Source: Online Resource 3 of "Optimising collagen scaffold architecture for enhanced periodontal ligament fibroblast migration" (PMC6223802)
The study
The authors make freeze-dried, cross-linked porous collagen scaffolds that differ in pore size, pore wall alignment and width of the transport pathways through the pores (percolation diameter), and test how human periodontal ligament fibroblasts move in them.

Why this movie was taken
It is one of six time-lapse movies used to track single cells in the seeding plane. Primary human fibroblasts carrying a red fluorescent label (CytoLight Red lentivirus) were seeded on a scaffold, left overnight, and imaged on a confocal system at 37 °C and 5% CO2. Red shows the labelled cells; the grey image is presumed to be bright field, showing the collagen scaffold. Single panel, labelled "Scaffold 2b"; the text does not explain this label, so which scaffold and imaging plane it shows is uncertain. Images were taken every 2 h; the printed clock runs from 0 to 46 h (the text says 42 h). Scale bar 100 µm.

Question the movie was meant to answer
How do individual fibroblasts move and what shapes do they take within this scaffold over about two days?

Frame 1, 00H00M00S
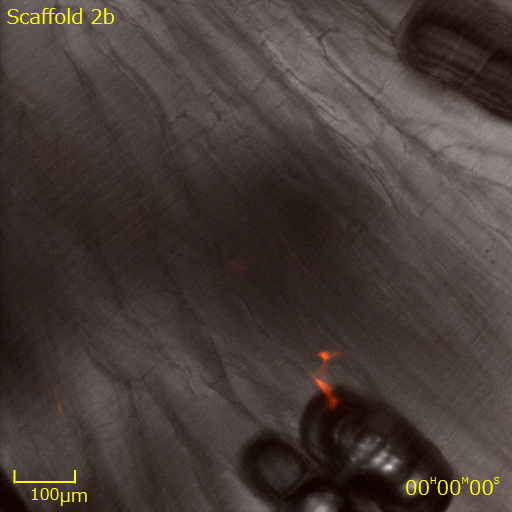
Periodontal ligament fibroblasts, which in the body maintain the collagen fibres tethering tooth to bone, are here placed in a porous collagen scaffold. In such matrices, fibroblasts generally grip collagen through integrins, extend actin-driven protrusions, and pull the cell body forward by actomyosin contraction while the rear releases. Pore walls offer tracks to follow, and the openings between pores limit where a cell can go. The experiment asks how this architecture shapes each cell's form and path.

After the overnight attachment, the cells have already spread. The CytoLight Red label fills a strongly branched structure about 100 µm long beside a dark-rimmed, rounded body, probably a trapped air bubble. A tapered lower part joins a compact upper part with side arms through a thin bridge, so this could be one branched fibroblast or two touching cells. Much fainter, slender labelled profiles lie elsewhere. One of them, near the middle, runs parallel to the ridges of the collagen wall, as expected if the wall guides it, while the bright structure crosses the ridges in part. The faint profiles may be cells outside the focal plane, and unlabelled cells would go unseen. One frame cannot yet show whether any cell is migrating.

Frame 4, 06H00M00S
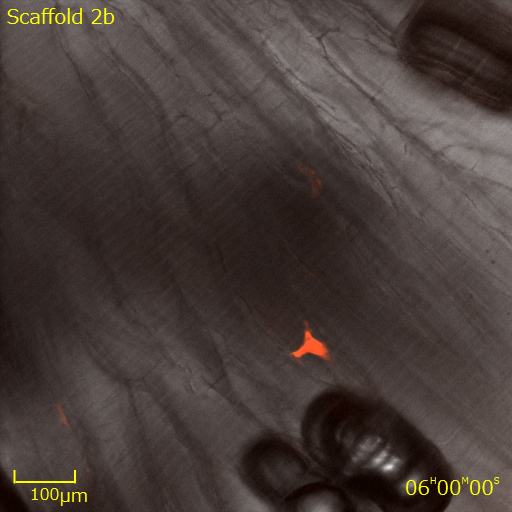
The bright fibroblast is now visibly remodelling and moving, probably by cycles of reaching, gripping and contracting. It first lost the tapered part beside the bubble, and a small labelled fragment remains near that place at 4 h, perhaps shed as the cell pulled away. By 4 h it had a thin process more than 100 µm long, running obliquely across the wall ridges. By 6 h that process was gone and the body had shifted about 40 µm toward the same side, gathering into a compact, three-armed shape. This fits actomyosin pulling the body toward an anchored tip, although retraction of a failed protrusion, or the process leaving the focal plane, could look similar. The stronger label probably reflects a thicker, better-focused body. The single compact form favours one branched cell over two, without proving it.

Near the scaffold's lower edge, two slender profiles lie in line along one ridge at 4 h, and by 6 h a very faint thread seems to link them. They are probably two in-focus parts of one fibroblast stretched over about 120 µm, so focus changes may mimic movement. The faint central line has barely changed, so it may be a stationary cell or autofluorescent collagen, which weakens my earlier guidance example.

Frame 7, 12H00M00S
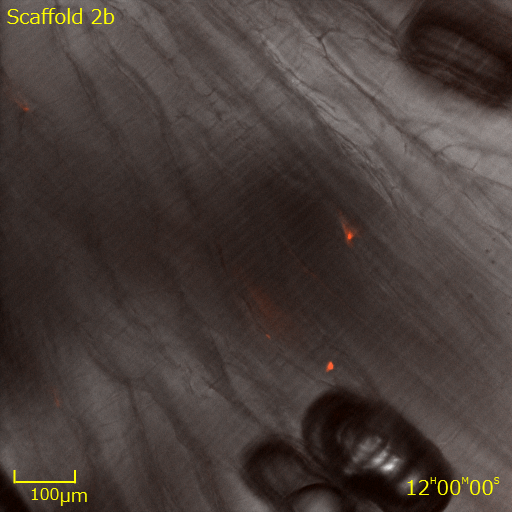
The fibroblasts probably move in depth as well as along the wall, as the pores allow, so each cell shows only while part of it crosses the focal plane. The bright three-armed cell is gone by 8 h, and a faint, blurred profile about 120 µm long, one end near its site, runs parallel to the ridges. The scaffold texture stays equally sharp, which argues against focus drift. The likeliest reading is that this cell elongated and left the plane. By 10 h the blurred profile lies about 50 µm further along the ridges, and by 12 h it is dimmer, which supports guidance by the wall.

A tiny labelled spot, a few micrometres across, appears at 8 h where the outer part of the 4 h process had lain, and it keeps its place within about 3 µm through 12 h. It is probably a scrap of cell left stuck to the wall; migrating cells can leave vesicles at the tips of retraction fibres (PMC11473597).

A compact labelled body appears beside the bubble at 10 h and shrinks to about 15 µm by 12 h. It could be a cell tip, a rounded cell or a shed fragment. A tailed cell newly visible above may be another fibroblast, because the linear profile seen at 10 h would have needed about 100 µm/h to get there. The central line has still not moved, favouring collagen autofluorescence.

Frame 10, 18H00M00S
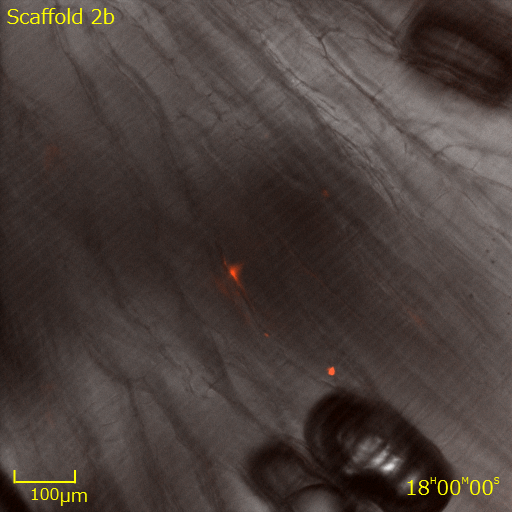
The clearest evidence so far that a fibroblast migrates along this wall comes from the labelled cell far upstream along the ridges. It is a sharp spindle about 50-70 µm long at 14 h. By 16 h it has a broad front and tapered rear, and both its long axis and its path follow the ridges. It advances roughly 10 µm/h, probably by gripping ahead while contraction draws in the rear. By 18 h only a blurred patch lies about 45 µm further on, so the cell has probably moved out of the focal plane.

Meanwhile a blurred profile in the middle gives way to a sharp, branched cell with its tail laid along a ridge. This probably means a cell climbed into focus. Whether it is the earlier elongated cell is unclear, since that body would have covered about 95 µm between 14 and 16 h.

The tailed cell vanished by 14 h. The body beside the bubble varies in shape but stays in place, so it is not migrating; it could be a rounded cell, an anchored tip or a fragment.

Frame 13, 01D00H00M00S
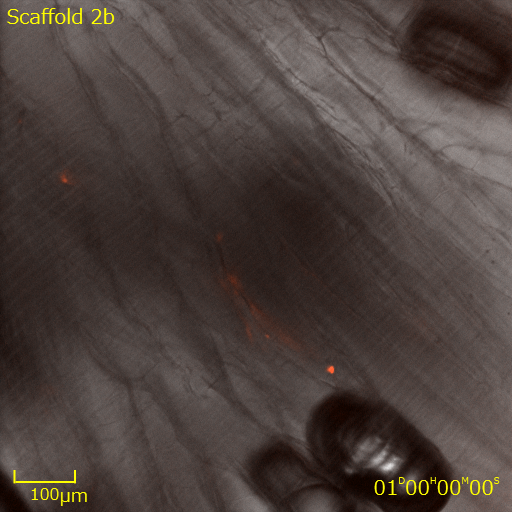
Anchorage probably lets a central fibroblast stretch along the wall before its rear comes free. By 20 h the branched body has shifted about 45 µm from its 18 h place, broadly along the ridges, while a compact spot appears above it. By 22 h that spot is the bright end of a straight profile about 140 µm long. By 24 h the end has dimmed and a blurred, branched profile reaches further along the ridges, as expected if the rear adhesion weakened, although sinking out of focus would look similar. A fainter second strand runs beside this profile along a fold at 20, 22 and 24 h, so two cells, or two arms of one, share this stretch and the outlines cannot be assigned to a single cell.

Near the lower edge, a spindle moves about 15-20 µm along the local ridges from 20 to 22 h, broad end leading, then vanishes. This again gives about 10 µm/h, if the same part of the cell was in focus. Across the ridges on the far side, a spindle shows only at 20 h, about 13 µm from where the tailed cell lay at 12 h. That cell may have stayed on its wall and returned to the plane.

The upstream cell lies partly across the ridges at 20 h, then compacts; a labelled body is about 60 µm further along by 24 h. Guidance is therefore not strict, if this is one cell. The body beside the bubble remains fixed, making a migrating cell less likely.

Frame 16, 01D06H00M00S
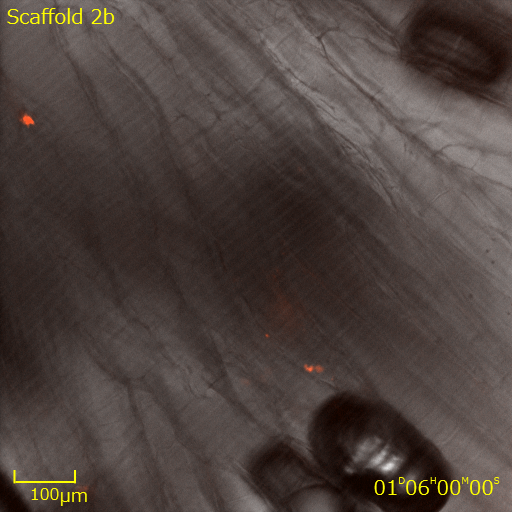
The upstream fibroblast probably uses its rear adhesion as an anchor while it stretches along the wall. At 24 h a faint spot lies behind its body. By 26 h a straight process about 90 µm long runs from that spot to a broader, branched end. By 28 h a slim spindle about 100 µm long lies further along the ridges, its middle about 70 µm on, much faster than the earlier 10 µm/h. The spot has not moved, and a barely visible tail still runs toward it, so the cell seems to have advanced while leaving part of its rear stuck to the wall. By 30 h only a compact body about 25 µm across remains, over the spot. The cell may have lost its forward grip and recoiled by actomyosin contraction, or moved out of focus while a second cell appeared there.

The body beside the bubble now looks like part of something larger. It enlarges by 28 h, and a tapering process about 60 µm long links it to a blurred cell body upslope, so it is probably the in-focus tip of a deeper fibroblast, or touches one. By 30 h the process is gone and the body is two-lobed and about 25 µm away, as if its hold had shifted. My reading of it as fixed is therefore weakened.

Otherwise the central profiles fade to a blur, after a short, sharp piece at 26 h only, so those cells have probably left the plane. A spindle near the lower edge, aligned with the ridges, is sharp only at 28 h.

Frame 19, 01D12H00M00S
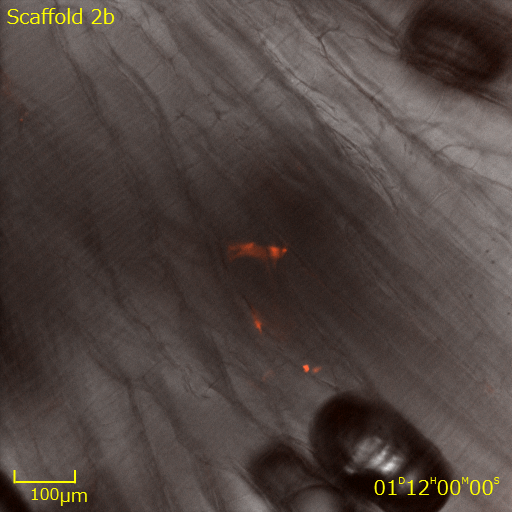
Central fibroblasts are probably gripping the wall at more than one place, then withdrawing arms and regathering. At 32 h a compact bright tip lies beside a blurred, branched body, as if a cell is re-entering the focal plane. By 34 h two slender profiles, about 105 and 55 µm long, run roughly along the ridges, with a faint arc leading from the shorter one toward the other. By 36 h a band about 95 µm long crosses the ridges where their upper ends lay. One forked cell that withdrew both arms would explain this, but two cells in contact would too.

A short spindle now lies further along the ridges. If it is the longer profile, it moved 40-45 µm/h, so a detached rear or another cell is likelier. The tiny central spot, in place since 8 h and still there at 34 h, is gone once this spindle's tip lies within about 15 µm of it. A passing cell may have picked it up or dislodged it.

The upstream body has left the plane, and only the fixed spot it was tied to at 26 h remains, so my recoil idea is untested. Such a lasting mark fits cell material stuck to the wall better than a live adhesion. Beside the bubble, the two lobes separate slightly but hardly travel, so fragments or tips of a deeper cell fit better than a migrating cell.

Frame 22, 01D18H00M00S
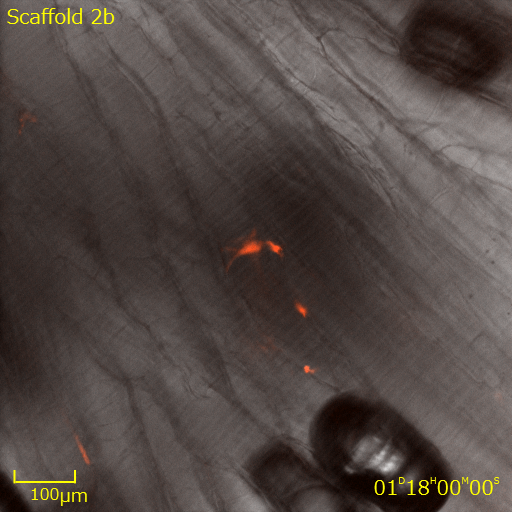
A central fibroblast seems to be testing its grip and reshaping without travelling, probably because its tips stay anchored while actomyosin pulls the body between them. At 38 h a dense body lies at one end of the former band, with two arms. By 40 h it has shifted along the ridges into a V, about 60 µm from the band's centre, yet both arms end near the band's old ends. By 42 h the body is back near its 36 h site, a return of about 60 µm in 2 h. Loss of the forward hold followed by recoil would explain this, as could a cell exchange through focus. The V supports my forked-cell reading, though a gap at 42 h still allows two cells.

The spindle further along blurs and vanishes; a compact body appears nearby at 42 h, perhaps a deeper cell's tip.

A spindle about 50 µm long near the lower edge sharpens along the ridges by 40 h, then stays put. Upstream, small labelled arms appear around the fixed spot from 38 h and branch by 42 h, so a cell is again touching that site. It may be the earlier fibroblast, still nearby below the plane, or a newcomer; the spot alone cannot show that the cell never left. The lobes beside the bubble rejoin in place, suggesting one structure.

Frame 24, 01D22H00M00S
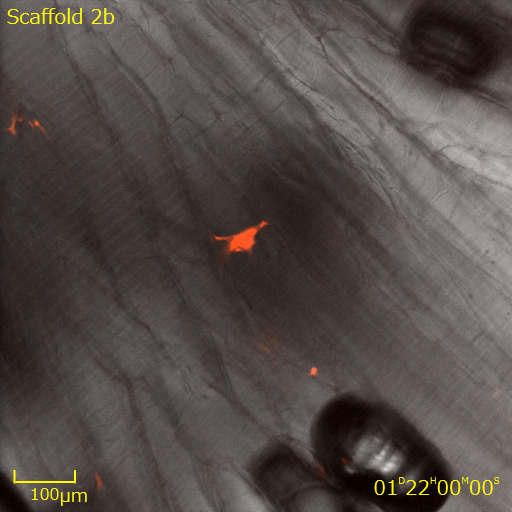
The central fibroblast draws itself together into one continuous body, probably by contracting between tips still anchored to the wall. At 44 h its lower edge is a smooth concave arc with a tapered arm along the ridges, the shape that adherent cells generally take when actomyosin tension pulls an edge inward between adhesions. The arc alone does not measure that force, since cells on structured supports can form such arcs even without the tension-building myosin IIA (PMC8391736). By 46 h that arm is gone and the body lies about 25 µm back upstream, its arms now crossing the ridges. The closed gap strengthens the one-cell reading, though two overlapping cells are still possible.

The spindle near the lower edge drops out of view at 44 h, and a shorter one appears about 55 µm further along the ridges by 46 h. If it is the same cell, it moved at about 14 µm/h, close to the earlier pace.

The upstream cell regains two sharp arms spanning about 70 µm, with its middle probably out of plane. The compact body downstream of the central cell vanishes. The body beside the bubble rounds to about 10 µm and barely moves, so a fragment or cell tip remains likelier than a migrating cell.

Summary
Periodontal ligament fibroblasts on this collagen wall probably work through cycles of integrin grip, protrusion and actomyosin contraction, though neither adhesions nor actin is labelled. At 0 h a branched cell, or two touching cells, spans about 100 µm beside a probable air bubble. It retracts a part, shows a long process at 4 h, regathers by 6 h and is gone from the plane by 8 h. Short advances along the ridges follow, at about 8-12 µm/h, upstream at 14-16 h and near the lower edge at 20-22 h. Longer apparent displacements could be exchanges of cells through focus. From 20 to 30 h, elongated profiles reach or exceed 100 µm, then fade or shorten, and at 28 h a process ties the compact body beside the bubble to a blurred, deeper cell. From 36 h a central cell, probably one, reshapes within about 60 µm, forming a band, a V at 40 h, a concave-edged body at 44 h and a compact body with short arms at 46 h. Reshaping therefore exceeds net travel.

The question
Partly. Shape is answered best: fibroblasts are spindle-shaped, branched, forked or compact, and probably switch forms within 2-4 h (0-6, 14-18, 36-46 h). Movement is answered less well. Short advances follow the ridges at about 10 µm/h, with the best case at 14-16 h, but the 36 h band and the 46 h arms cross them, so guidance is not strict. Profiles also return to nearly the same places near the lower edge, and on the far side at 12 and 20 h, so some cells may stay on one wall and drift in and out of the plane. With such exchange, 2 h sampling cannot secure identities, long paths or speeds. Without a matched comparison, and with the scaffold label unexplained, this movie cannot show that pore size, alignment or percolation diameter causes any of this behaviour.

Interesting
First, two tiny labelled spots hold their places within about 3-5 µm for many hours while cells come and go. The central one lies where the 4 h process had been, is visible in every image from 8 to 34 h, and is gone at 36 h when a spindle's tip lies nearby. The upstream one is where a process was rooted at 26 h, stays when the spindle moves ahead at 28 h, and remains detectable to 46 h. They are probably cell material left on the wall by retracting processes, possibly migrasome-like vesicles (PMC11473597), though these are usually smaller, 0.5-3 µm. Confidence is moderate that they are fixed and low for their identity. Z-stacks every 10 min with membrane, tetraspanin and paxillin reporters would separate remnants from live adhesions.

Second, the central cell's body shifts about 60 µm from its 36 h site by 40 h and returns by 42 h, suggesting tension between opposing anchors. Confidence is moderate for reshaping and low for recoil. Laser-cutting one arm, or inhibiting myosin II with blebbistatin, would test it.

Third, the clearest folds of the wall stay within about 3 µm of their starting positions through 46 h despite these shape changes. The cross-linked wall may resist cell traction, or deformation may be too small or deep to see. Confidence is moderate that large deformation of the sharp folds is absent, but the dim wall under the central cell has too little contrast to judge. Beads embedded in walls of different cross-linking would measure it.

